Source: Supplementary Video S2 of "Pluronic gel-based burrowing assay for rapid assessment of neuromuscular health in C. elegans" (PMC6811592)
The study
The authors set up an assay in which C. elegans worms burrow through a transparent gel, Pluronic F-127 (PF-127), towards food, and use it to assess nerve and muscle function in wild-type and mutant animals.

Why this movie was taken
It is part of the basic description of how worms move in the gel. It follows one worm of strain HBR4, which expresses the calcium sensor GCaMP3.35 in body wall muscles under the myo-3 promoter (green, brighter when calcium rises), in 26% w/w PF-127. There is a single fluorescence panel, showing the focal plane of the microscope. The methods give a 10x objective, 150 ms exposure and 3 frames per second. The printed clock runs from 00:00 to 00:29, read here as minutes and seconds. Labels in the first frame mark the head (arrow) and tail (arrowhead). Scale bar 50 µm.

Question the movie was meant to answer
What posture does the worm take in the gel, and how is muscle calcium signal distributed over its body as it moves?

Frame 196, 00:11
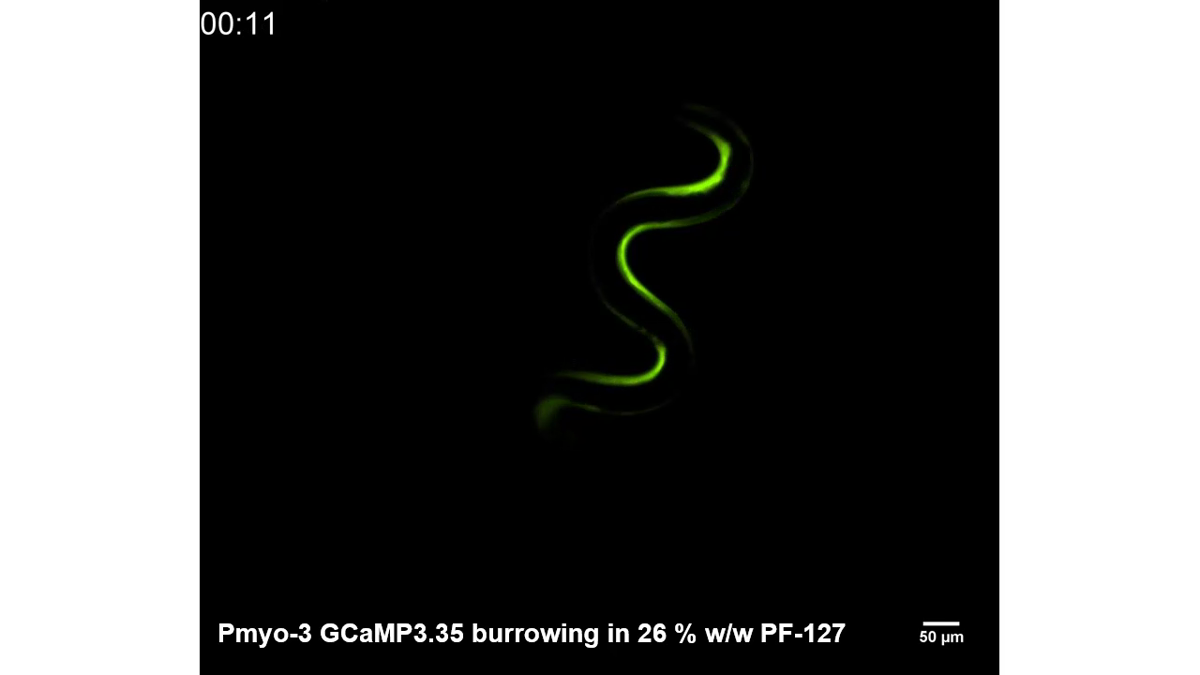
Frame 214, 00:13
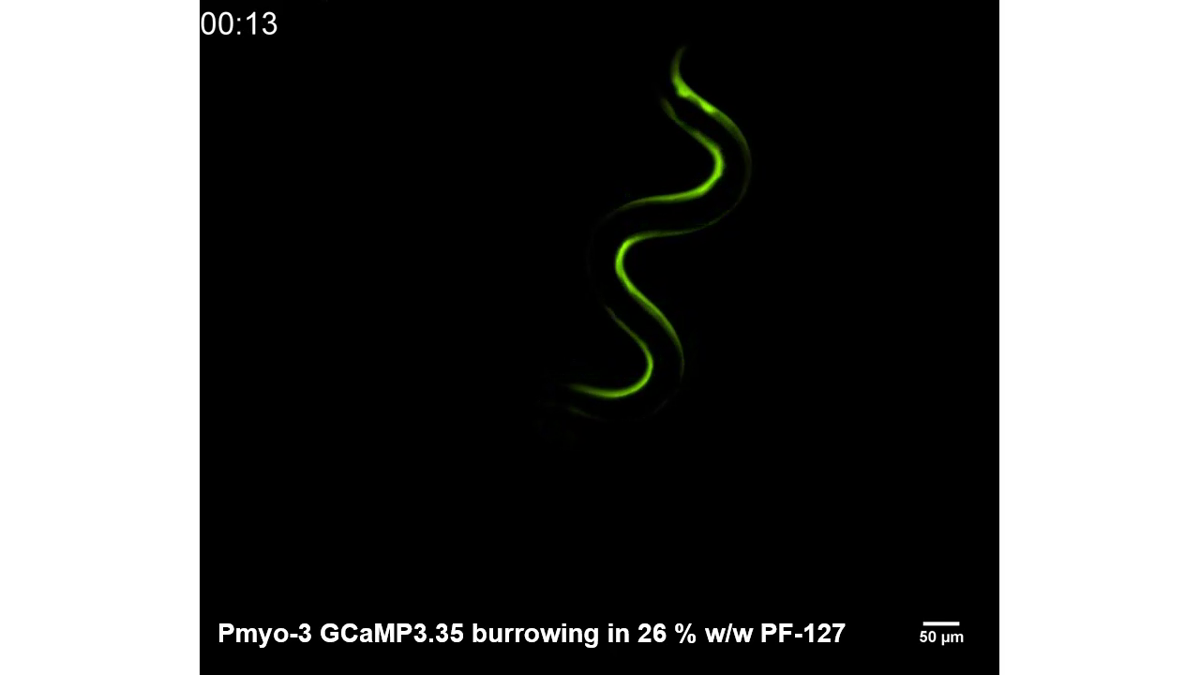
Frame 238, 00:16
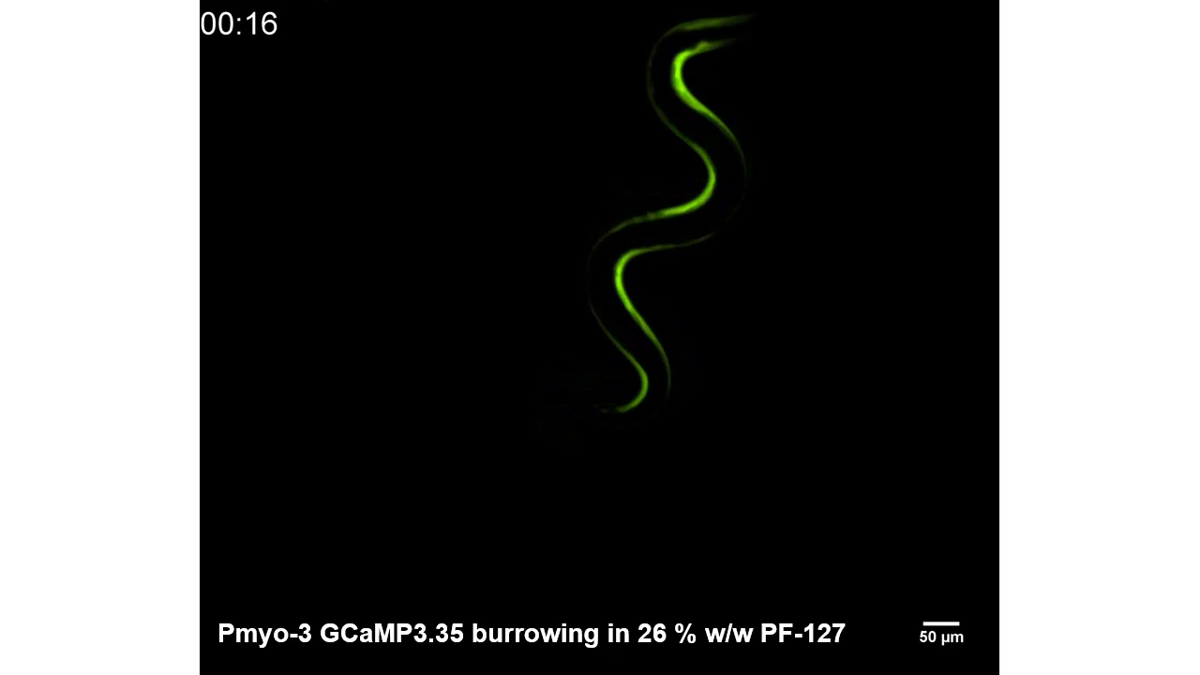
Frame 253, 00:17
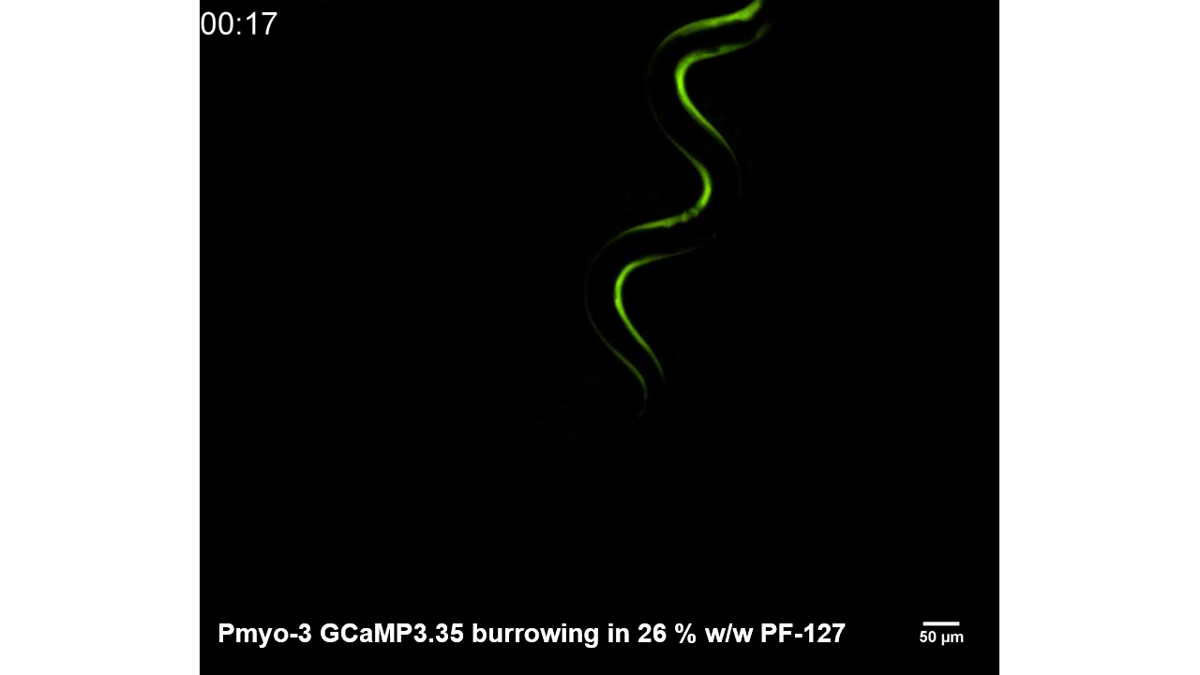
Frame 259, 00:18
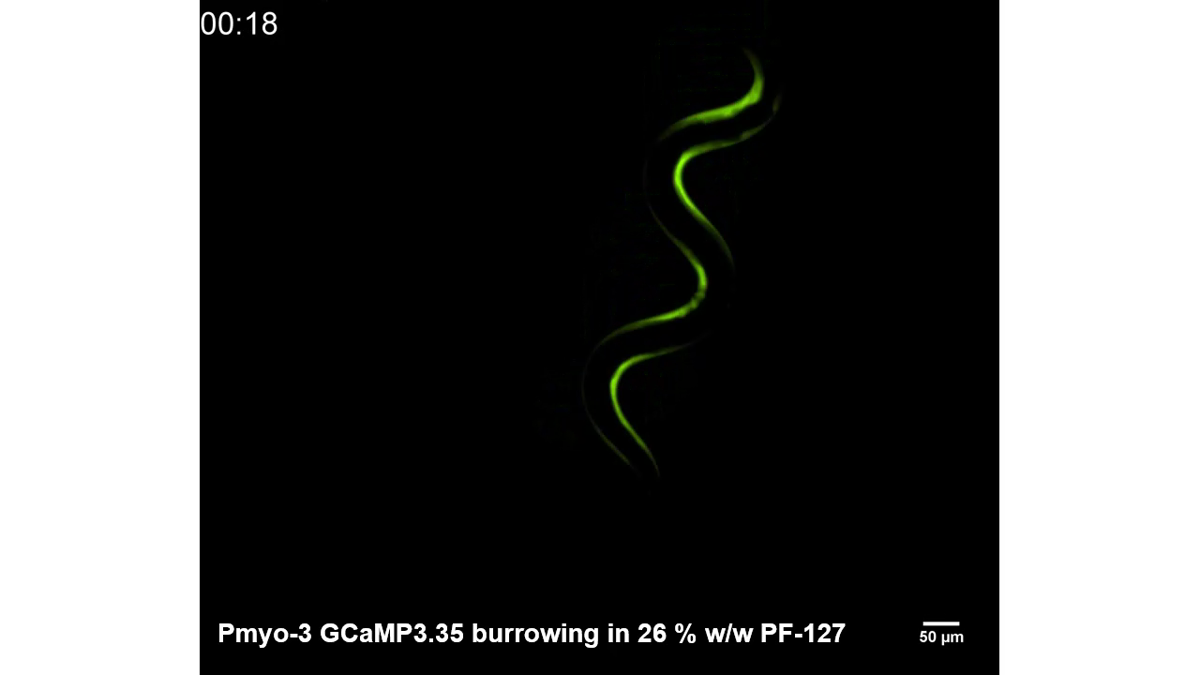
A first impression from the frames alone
New bends become steadily shallower without a matching change in wavelength or rhythm, and focus argues against body roll. Seen in frames: the first full bend behind the head falls from about 130 to 105 to 80 µm deep, while the spacing of successive same-side bends stays near 280-300 µm and half-cycles stay at 4-5 s. If this were only rotation of the bending plane, a drop of this size would need a tilt of about 50°, moving opposite apices tens of µm apart in depth. The early blurred rear shows that this optical setup reveals depth, yet both flanks stay sharp late in the movie. Inference: true bend amplitude probably falls, through proprioceptive adaptation to load, muscle fatigue, or a response to softened gel.

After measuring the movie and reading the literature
A burrowing worm's bends grow steadily shallower
Over about 20 seconds one worm burrowing in gel made its successive body bends shallower while keeping the same rhythm, and a fixed mark on its muscle shows that most of this flattening is real and not the body tipping out of view.

This is one worm and five well-tracked bends, with no second worm to test it and no manipulation. The cause of what follows is untested.

A worm pushing through stiff gel might hold one gait or change it as it goes. This one changes. The movie opens with a tight posture whose rear is out of focus; the authors' caption calls it a 3D posture. I fitted a midline between the two muscle bands. At the same place behind the head, bends are 127, 102 and 74 µm deep at 11, 19 and 29 s, close to the first reader's values. Across seven body positions curvature falls in 20 of 22 comparisons between consecutive bends and in 16 of 16 between same-side bends, all drawn from the same five bends. Half-cycles stay at 4.2-4.9 s. The decline is not perfectly smooth: depth falls in steps, one bend is sharper than its predecessor near the head, and each bend also weakens as it travels.

The wavelength claim needs correcting. Straight-line spacing of same-side bends is flat near the head, but along the body it shortens from 413 to 333 µm, and a sinusoid fit gives about 430 to 370 µm.

Such shortening could itself mean a tilted body, so projection was tested directly. A fixed gap in one muscle band, probably at the vulva, should approach the head if the body tilts. My first search was too narrow to be decisive. A wide search puts the gap at 492 µm early and 474 µm late. Artificially squeezing the early posture to 0.85 of its width moved it to 435 µm, and stronger squeezing to 406-426 µm with wide scatter. The real drift, about 4%, permits a slight tilt but not the roughly 50 degrees needed. The same stretch of body straightens, chord over arc rising to 0.86, and the two bands keep their separation. Most of the fall is therefore real, on better evidence than sharpness of focus.

The simplest cause, inferred, is ordinary gait variation after a deep turn. Agar trails show such changes of amplitude and wavevector between segments, with larger amplitude in deep turns. Only the gradual course in gel is left as new. Fatigue looks unlikely because the rhythm holds, though brightness falls modestly. Load adaptation, gel softening and a fading light response remain open.

The text, figures and supplement passages examined do not report bend amplitude for this worm.

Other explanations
1. Body roll or tilt explains most of the fall (about 6%). For: 3D start; apparent along-body wavelength shortens by about 14%, as tilt would give; the gap drifts about 4%. Against: positive control and flank geometry.
2. Tracking or focus artefact (about 4%). For: rear bends before about 11 s are mis-tracked. Against: three smoothings, seven body windows.
Causes of a real fall, none tested:
3. Proprioceptive adaptation to load (about 15%). For: graded amplitude at fixed rhythm fits. Against: no manipulation or baseline.
4. Muscle fatigue (about 7%). For: inner-band peak falls from 180 to 156, and late bends lose more curvature while travelling. Against: rhythm unchanged; 25 s is short beside the 2-h assay in the same gel. Bleaching and calcium cannot be separated in one channel.
5. Softened gel or reused burrow (about 5%). The head enters new gel as the worm advances (inference); not tested.
6. Fading response to the excitation light (about 8%). Not testable here.

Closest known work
Nearest, opened: PMC3391229. Crawling worms change curvature amplitude, wavevector and phase between trail segments, and deep turns come from larger amplitude or lower wavevector. Same: lower amplitude and higher wavevector on leaving a deep posture. Left as new: a run of 5 bends falling gradually in stiff gel in 1 worm, where that paper describes abrupt, irregular jumps on agar.
PMC6040744 (opened): 3D posture by light field; the oscillator amplitude varies with the animal's orientation, which is the rival tested here.
PMC4277086 (opened): period and wavelength differ between viscosities; not drift within a run.
PMC8932558 (opened): FLP-18 promotes body bending in the escape response; not a decay series in gel.
PMC4854516, PMC12520774 (not opened; abstracts): control of head- and body-bend amplitude.
PMC6811592: source paper, opened.

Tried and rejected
A closed-mask skeleton jumped onto the bright band and was replaced. A sign bug emptied the first bend table (redone). Rear bends before about 11 s discarded. The claim of six strictly falling bends was narrowed to five, with exceptions, after matched-position checks. The narrow-window landmark search was replaced by a wide search with positive control. Lab-frame slip was not used, because stage jumps contaminate it. Brightness rejected as evidence of fatigue. A search for roll-manoeuvre papers did not find the cited one.

